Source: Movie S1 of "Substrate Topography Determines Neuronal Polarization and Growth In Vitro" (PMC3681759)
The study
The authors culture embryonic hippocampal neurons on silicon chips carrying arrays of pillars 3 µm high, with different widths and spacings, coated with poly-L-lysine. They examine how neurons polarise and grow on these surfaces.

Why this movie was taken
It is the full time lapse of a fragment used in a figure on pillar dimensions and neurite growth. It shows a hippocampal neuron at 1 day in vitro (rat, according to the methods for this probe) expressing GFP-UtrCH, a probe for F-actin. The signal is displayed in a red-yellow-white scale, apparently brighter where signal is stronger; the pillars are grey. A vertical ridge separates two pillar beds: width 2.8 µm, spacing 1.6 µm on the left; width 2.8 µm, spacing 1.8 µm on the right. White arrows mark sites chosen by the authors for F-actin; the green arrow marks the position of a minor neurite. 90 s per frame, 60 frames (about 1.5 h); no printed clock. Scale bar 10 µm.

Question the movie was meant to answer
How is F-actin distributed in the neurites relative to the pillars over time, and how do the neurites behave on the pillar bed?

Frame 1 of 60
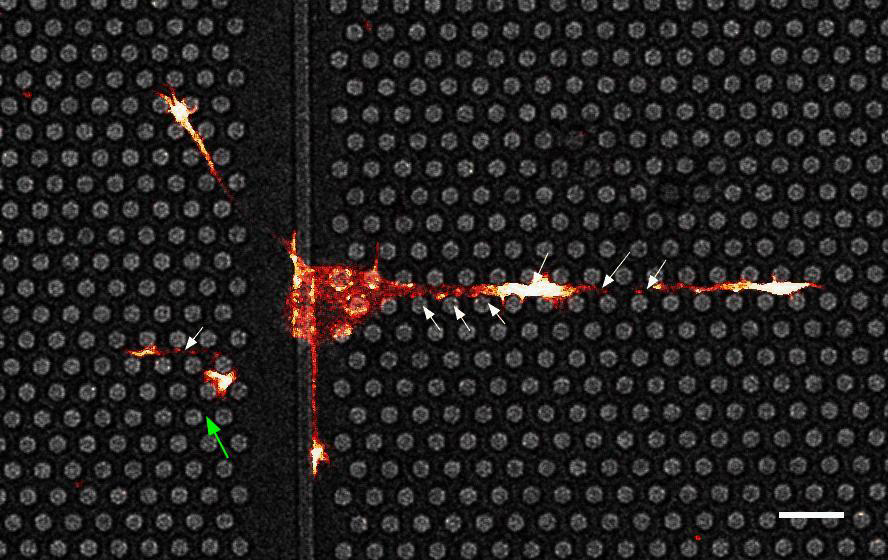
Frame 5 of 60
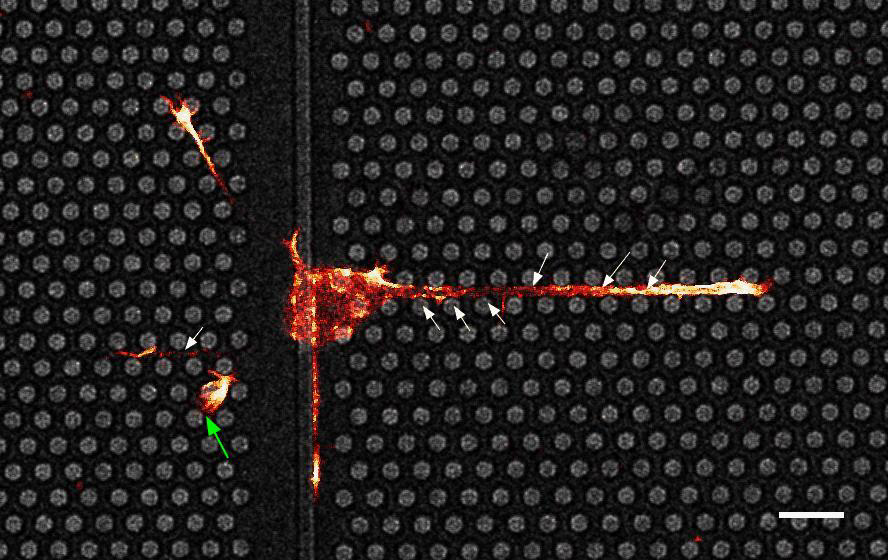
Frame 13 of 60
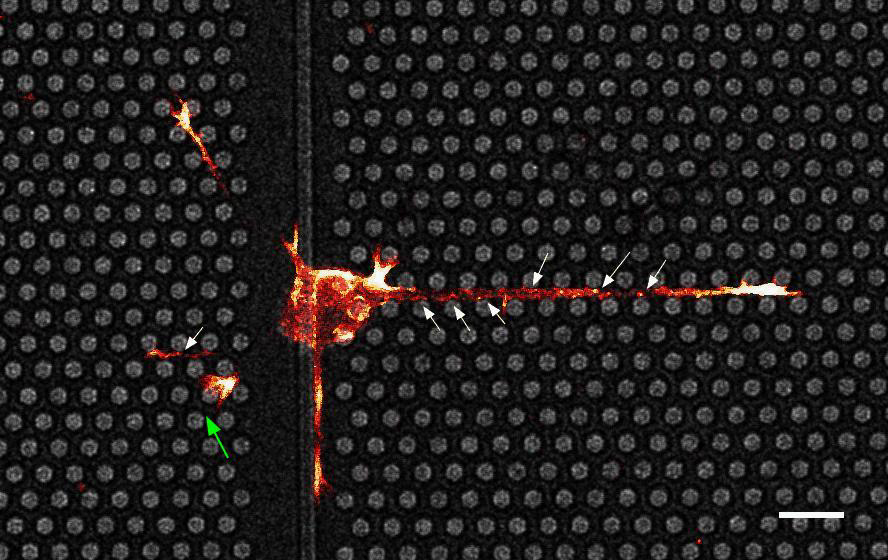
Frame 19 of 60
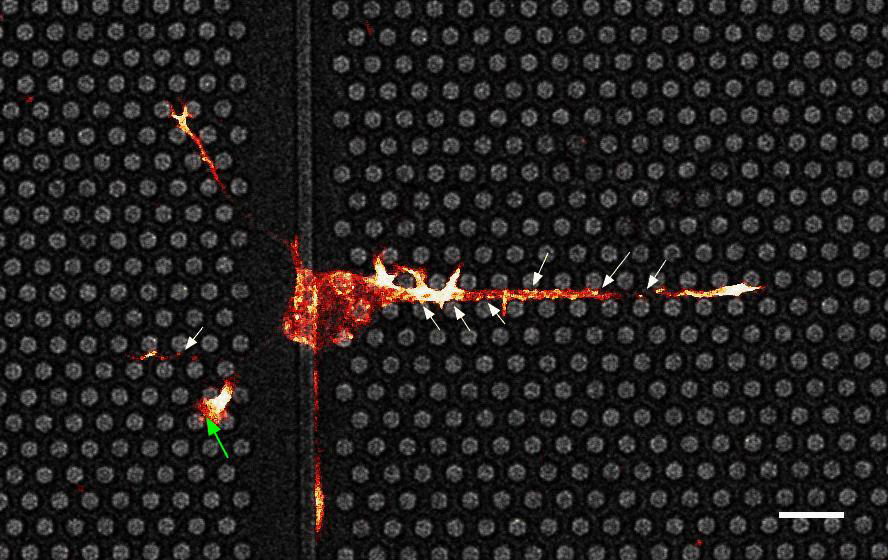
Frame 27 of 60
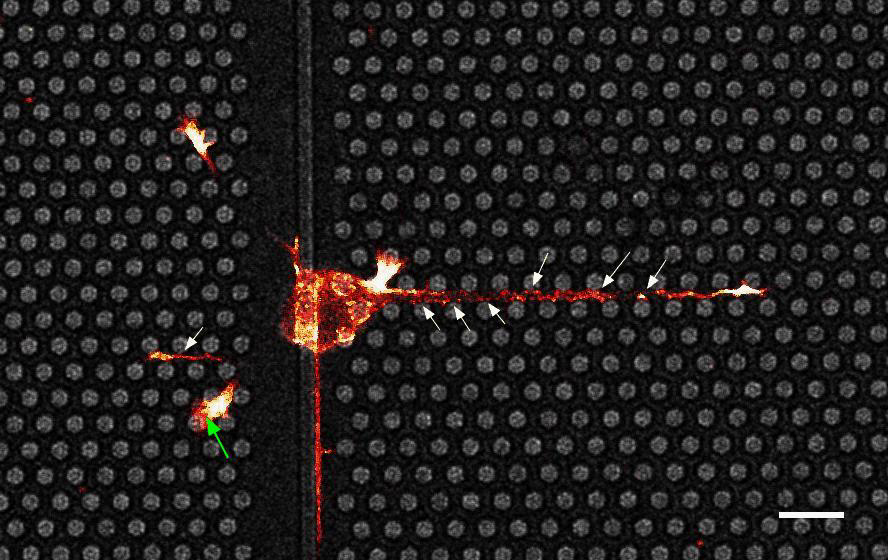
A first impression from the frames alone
The thin and green-arrow neurites may be two branches of one process split at an edge pillar. Seen: the near ends lie within about one pillar pitch. In frames 38-39 the near end of the thin neurite curves down around an edge pillar toward the near end of the green-arrow neurite, and other frames (1, 7) hint at the same link. A faint strand from the soma heads to this shared region in frame 49. Inference: a single dim stem may cross the gap and fork around a pillar. If so, their alternating surges would show actin waves being routed at a branch point, rather than competition between independent neurites. Caution: the stem is barely detected and two stems could overlap.

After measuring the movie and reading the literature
Two neurites probably share a stem that forks
In the one nerve cell filmed, two thin extensions that look separate probably come from one very faint stem that forks around a pillar, but only one of six testable actin pulses seen in that stem was clearly followed by growth of just one arm.

What cannot be settled comes first. This is one cell with one fork in one movie; there is no membrane marker or z-stack, and the test of pulse routing was mostly negative.

Developing neurons test several extensions at once, and actin pulses from the cell body are linked to which one grows. Here the thin and green-arrow neurites look detached because their shafts over the flat gap are too dim. The first reader suggested they are arms of one process.

The images favour that. After drift correction, one strand leaves the lower-left soma, reaches an edge pillar and divides: one arm continues as the thin neurite, the other bends down the soma-facing side to the green-arrow base. In brightness, independent of the compressed colour, stem, downward link and thin near end exceeded 7 of 7 equivalent pillars in 4 of 4 time windows. Several results weaken this. Seven controls allow no rank p below 1/8. A simpler box measure failed. A direct soma-to-green path, meant as a control, also exceeded its maximum pooled and in 2 of 4 windows, by a small margin. The ridge, 0.8-0.9 µm wide, could hold two bundled processes. I put a shared stem at about 75%; whether the pillar caused the fork is untested.

The idea that the fork routes actin pulses has thin support. Of seven stem pulses, six can be followed. One, frame 28, is clearly followed by one arm only: the thin arm brightens, its tip advances about 15 µm in three frames, and the green patch stays put. Even this rise is at the 93rd percentile of ordinary changes. Frame 33 precedes the green surge at 36, but that surge starts from a patch parked since frame 1. The other four, including the brightest at frame 49, have no clear advance. Detrended arm signals show no significant alternation.

The paper shows the region in Figure 5D, with a legend about a minor neurite 'extending its processes', and discusses actin at pillar contacts. It states neither stem, fork nor routing. The nearest work I opened, PMC13538037, describes somatic actin waves and growth of the neurite that receives one; PMC5372798 describes waves shared among neurites, and PMC5741660 disputes net growth. What remains possibly new is the choice at a fork within one neurite, resting on one clear event. An older paper on waves and branching could not be opened. The practical point is modest: in this cell, these two neurites should not be counted as independent without a fill.

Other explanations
1. Two separate neurites, bundled over the gap or with a second faint root. For: ridge of 0.8-0.9 µm is near optical resolution; direct soma-to-green path above control maximum pooled and in 2 of 4 windows. Against: z only 0.7 to 1.3, path ends beside the very bright base, no second strand visible in averages. About 20%.
2. Contact, not fork: the arms touch at the pillar. For: their distal ends do meet around frames 39-45. Against: the green arm then needs its own root. Included in the 20%.
3. Artefact of colour blocks, drift or pillar halo. Against: link and stem persist after drift correction and in the brightness comparison. For: the first brightness box failed. About 5%.
4. Local release of stored actin explains the frame 36 green surge. For: patch parked in frames 1-35. Not separable from the weak stem pulse at 33. About 65% for that event.
5. Alternation or competition between the arms. Against: detrended correlation 0.17, inside the shift null of -0.28 to 0.32; no alternation is demonstrated.

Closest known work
Nearest, opened at passages: PMC13538037: actin waves from the soma, and selective growth of the neurite that receives the wave. Same: pulse from the soma, then growth of one process. Differs: choice among neurites at the soma, many neurons. Left as possibly new: the choice happening at a fork within one neurite, with 1 clear event.
PMC5372798 (opened at passages): waves made in the soma and distributed randomly among neurites; tip growth on arrival. Same and different as above.
PMC5741660 (opened at passages): waves at 2-3 µm/min give no net elongation, a caution here.
PMC4805541 (opened at passages): waves and growth before one axon forms; no branch-point passage returned.
PMC12457675 (opened at passages): actin waves guided by nanoridges; cites Ruthel & Hollenbeck 2000 for alternating growth of axon branches, which I could not read.
PMC2845293, Flynn 2009 (could not be opened): title links waves to neurite branching; it may already describe waves at branch points.
PMC3911915 (abstract opening only): competitive growth among branches of one tree.

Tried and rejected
Rectangular brightness boxes did not separate stem or link from control pillars; replaced after seeing that result by sampling along the strand, so the paths were chosen with the picture in view. The direct soma-to-green path, meant as a control, exceeded its own maximum pooled and in 2 of 4 windows. Stem-to-branch cross-correlations were weak. Alternation was not above a shift null. Event changes: thin 91st, 93rd, 35th and green base 80th, 44th, 55th percentile after frames 21, 28, 49; none passes 95. The 6-pulse tally uses a threshold of 3 chosen after the data were seen, and tips read from the a check list, not a new run. Green-tip positions in frames 33-36 are contaminated by the thin tip, so the green intensity trace was used. The left-flank link was not significant overall (z=1.0). Early averages without drift correction were redone. No calls remained for further tests.

